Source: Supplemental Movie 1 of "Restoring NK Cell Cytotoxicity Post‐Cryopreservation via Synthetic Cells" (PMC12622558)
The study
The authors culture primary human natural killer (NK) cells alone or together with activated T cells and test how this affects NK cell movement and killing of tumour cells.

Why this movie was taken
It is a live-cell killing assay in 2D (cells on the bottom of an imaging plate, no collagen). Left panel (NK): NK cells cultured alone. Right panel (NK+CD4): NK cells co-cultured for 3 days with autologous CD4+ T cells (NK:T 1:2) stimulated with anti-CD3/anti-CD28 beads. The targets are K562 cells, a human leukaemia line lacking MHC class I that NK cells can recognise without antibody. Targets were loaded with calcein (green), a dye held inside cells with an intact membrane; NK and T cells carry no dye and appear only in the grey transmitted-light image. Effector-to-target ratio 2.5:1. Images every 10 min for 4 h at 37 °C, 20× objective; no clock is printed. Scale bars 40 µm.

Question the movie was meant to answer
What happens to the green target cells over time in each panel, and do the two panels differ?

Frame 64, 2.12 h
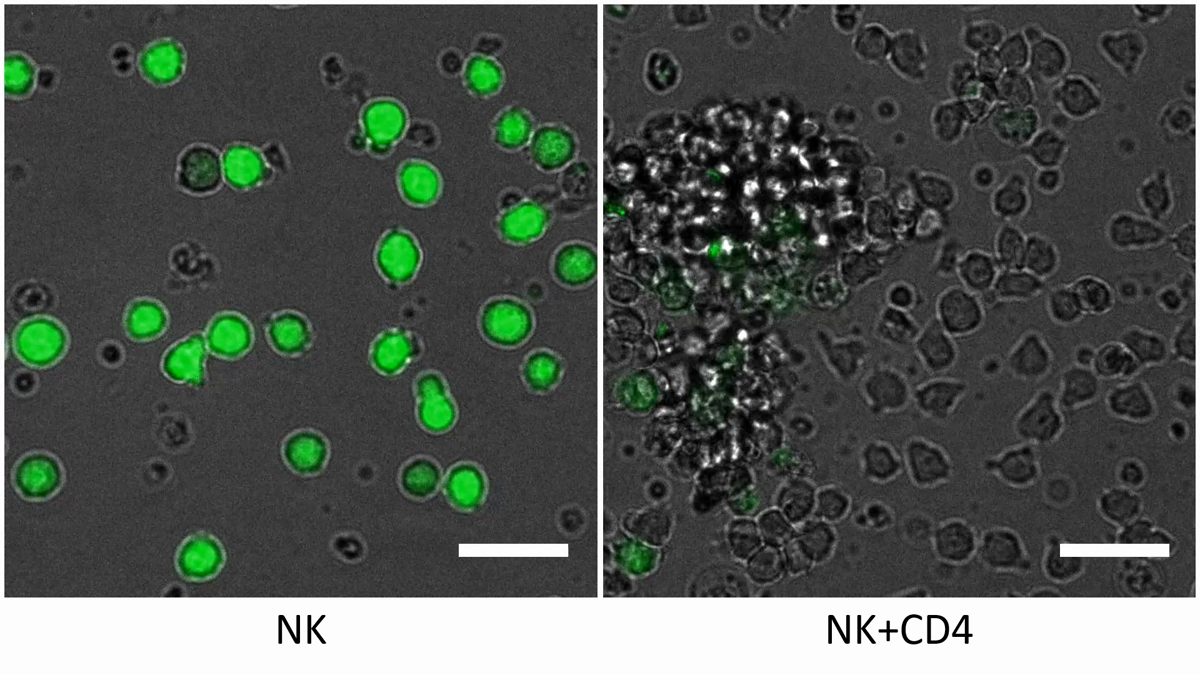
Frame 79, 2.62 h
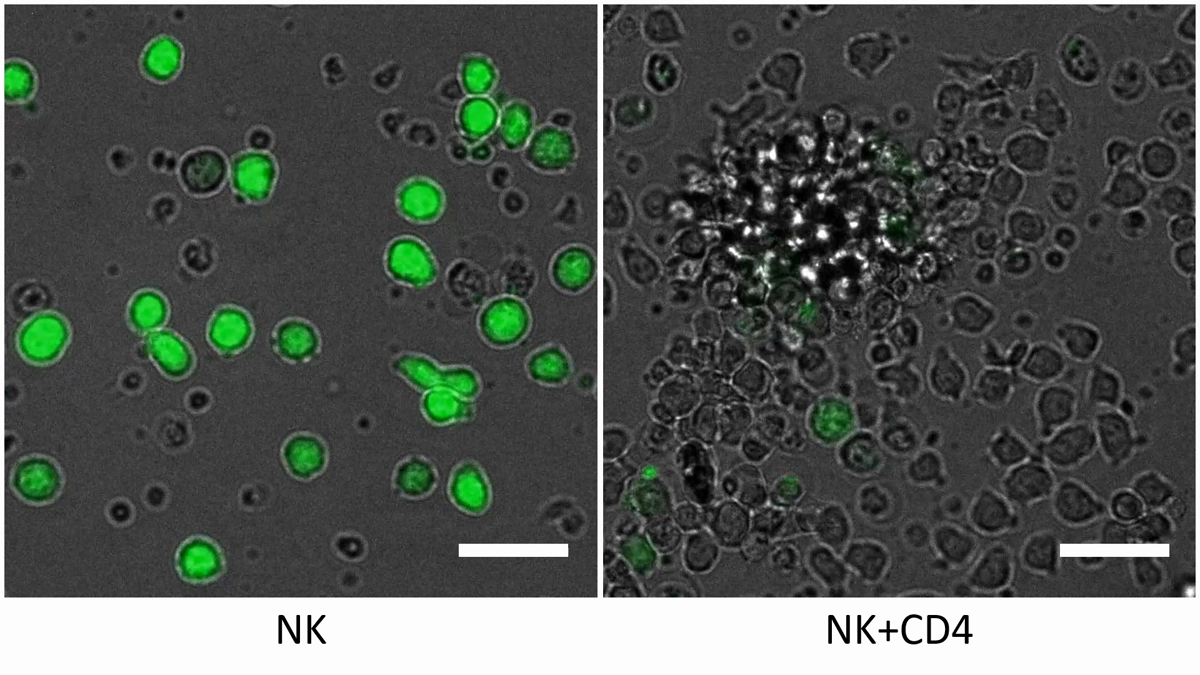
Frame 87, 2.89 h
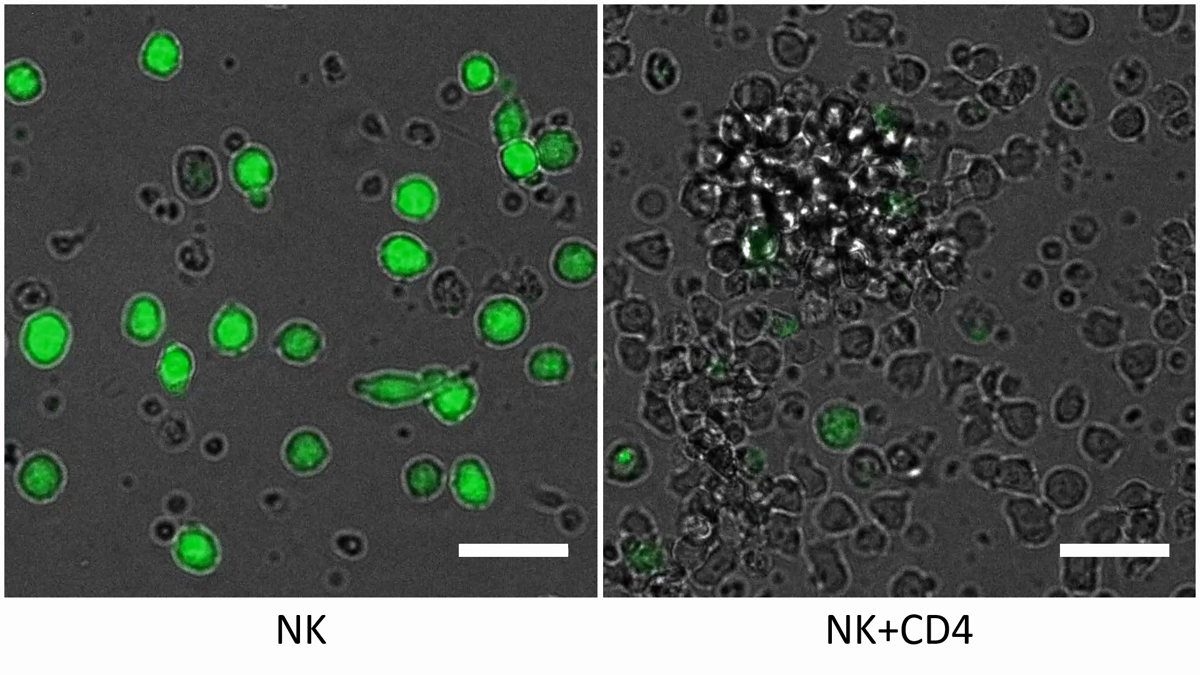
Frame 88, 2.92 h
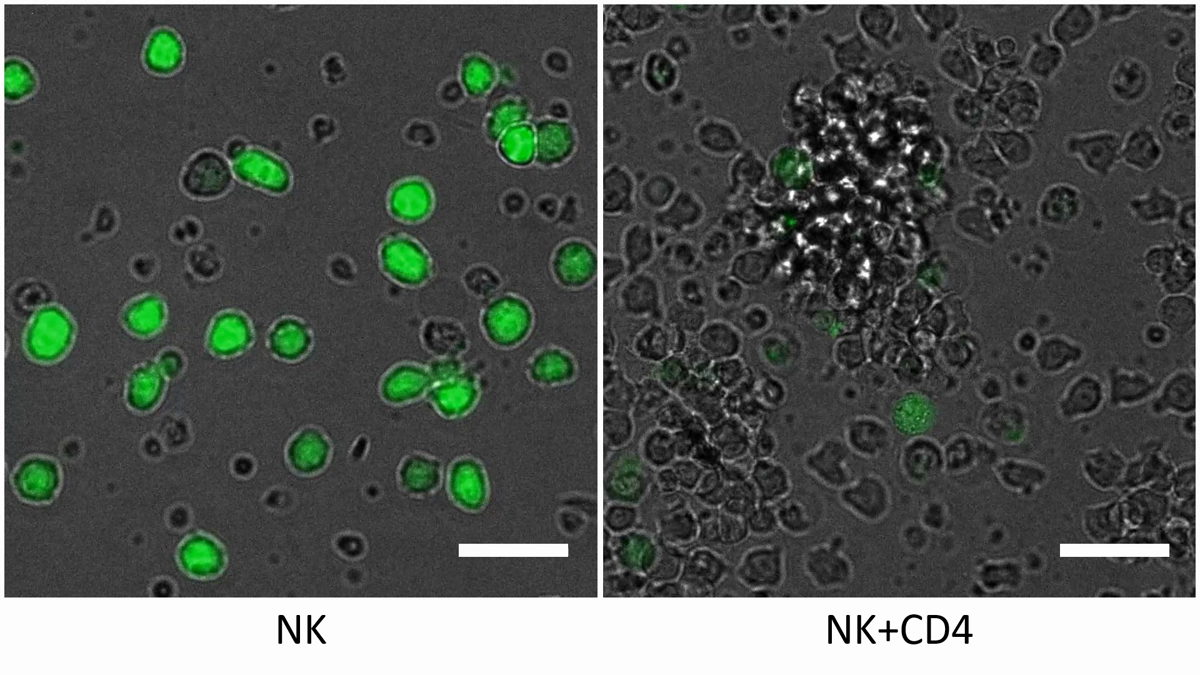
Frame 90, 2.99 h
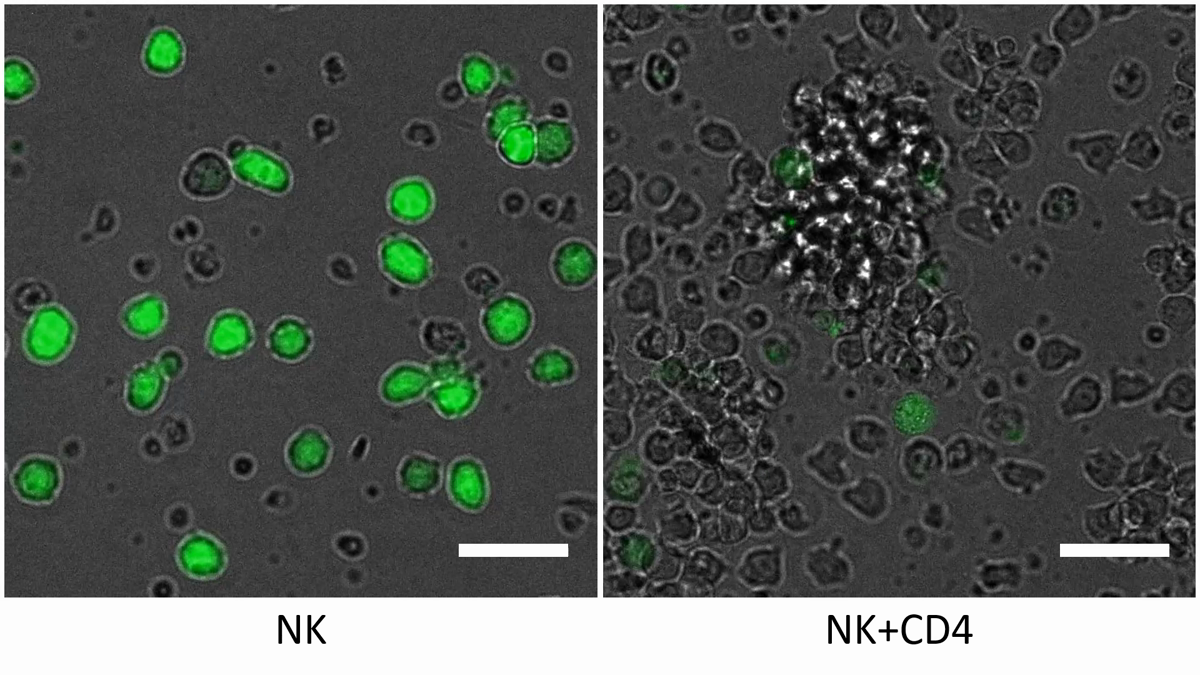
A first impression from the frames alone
A blebbing, shrinking target becomes displaced while its calcein stays bright. Frames: this target is nearly fixed for about 2 h, then blebs and wanders. One displacement, between 2.49 and 2.62 h, is roughly 30 µm by my estimate and ends beside its neighbours. Small bodies, some faintly dyed, travel with it. Known: high cortical contractility can drive bleb-based amoeboid movement, and apoptotic blebbing can also move a cell. Inference: attack or confinement may switch a stationary leukaemia cell into bleb-driven motion. Alternatively, it detached while dying and was carried by attached cells or fluid. It matters because calcein would score it as unaffected.

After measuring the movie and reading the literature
Bright leukaemia target shifted, probably passively
One leukaemia cell that sat still for about two hours shrank, shed dye-bearing bodies and was shifted about 30 micrometres in ten minutes while still glowing; it was probably moved passively, perhaps by attached killer cells, rather than crawling by itself, but the force was not seen.

What could not be tested comes first: there is no actin, caspase or NK label, images are ten minutes apart, and the focal event is one cell. Its cause is inferred.

Seen: in the NK-alone panel one large calcein-loaded K562 cell stays in place for about two hours. NK-sized dark bodies touch it at 120-130 min. It rounds up, then moves 7, 9, 14, 19, 33 and 21 µm in successive images and lodges between two neighbours. The usual target step is 1.4 µm, the 95th percentile 6.3 µm. Drift is small, the file is 25 images padded to 120 frames, and no swap partner is visible. Its green area falls 28% in an hour in which four neighbours change by +2 to -16%. Bodies attached to it hold dye in 8 of 8 readings against far-side controls. Whether its own dye falls is unknown because the display is near its ceiling.

The proposed switch to bleb-driven crawling is not supported. The cell moves as a sphere without a leading edge, and its attached bodies lie on no consistent side. The bodies may well be blebs, but nothing shows that they drive it.

NK carriage is the leading, unproven alternative. A second target in the panel, without marked shrinkage, moves with an undyed lymphocyte-like body that starts on its leading side in 6 of 6 measurable steps. Leaving out the focal cell, steps over 8 µm occur in 8 of 196 contacted and 1 of 344 uncontacted target-steps; late images keep this at p=0.036 here, or 0.07 at another threshold. Against it, the focal cell's nearest body leads at the start in only 4 of 6 steps and trails in the largest. Late-only contact tests fail in Movie 2 and both panels of Movie 3, and 21 of 79 large steps over four panels had no contact. A dying cell drifting or being bumped with its own fragments is therefore a serious rival, although lysed ghosts nearby move the other way.

The source text, Fig. 1 and the supplement passages and page that I examined do not mention it. The literature already notes NK cells dragging targets and blebbing targets with slow calcein loss. The stable-bleb study found such cells non-motile on unconfined two-dimensional surfaces, the geometry here. What is left as new is two tracked examples. This is of low novelty: a reminder that targets in such assays can move before dye is lost.

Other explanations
(1) Detached dying cell, carrying its own blebs, drifting or bumped by local fluid or crawling cells without being towed: about 35%. For: rounded, sharp rim, dyed bodies 8 of 8, no consistent leading side. Against: neighbours and a free lymphocyte stay fixed; two lysed ghosts nearby move down-left from 160 to 200 min while the target moves right, so no broad shared flow. (2) Active bleb-driven crawling: about 6%. For: dyed bodies may be blebs; about 3 µm/min is feasible. Against: spherical body without a leading edge; largest step has the nearest body behind and the last has it in front; no confinement in this assay, and stable-bleb cells are non-motile on unconfined 2D. No actin or inhibitor test is possible. (3) Contact with neighbouring targets: about 5%, only for the end of the path. (4) Identity swap, drift or splice: about 4%; not seen, but 10 min sampling cannot fully exclude it.

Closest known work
Nearest: PMC3945532 (opened): in human NK microwells it was 'occasionally observed that NK cells dragged target cells along after termination of the conjugation phase (data not shown)'; death scored from calcein decrease with blebbing or swelling. Same: targets displaced by attached NK cells. Differs: 293T targets, no distances. PMC2980494 (opened): about half of slowly dying NK targets bleb with partial, slow calcein loss (20% left at 69 min in one example). Same: blebbing target still dyed; differs: no displacement. PMC4328143 (opened): stable-bleb migration; non-motile on unconfined 2D. PMC8323222 (opened): NK killing mode depends on target membrane dynamics; not motion. PMC4820656 (opened): calcein targets in microwells; returned passages silent on dragging and blebbing. PMC4011687 (opened): attached CTL move little because keratinocytes hardly move. Left as new: only distances for two K562 targets.

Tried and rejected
Splice, drift and identity swap: not supported. Broad flow: against, from opposite ghost motion. Green in the bodies as glare or colour bleeding: rejected by the far-side control. Consistent towing of the focal cell: tested and not shown. Contact as cause in all movies: time-restricted tests fail outside the main movie, and lymphocyte number rises with time. The 26.5 µm step at 210 min in the lower clump is a probable linking error but stays in the automated counts. Movie 3 steps and dark bodies were not checked one by one; some are probably mislinks or debris. 'Calcein unchanged' not accepted (display ceiling).

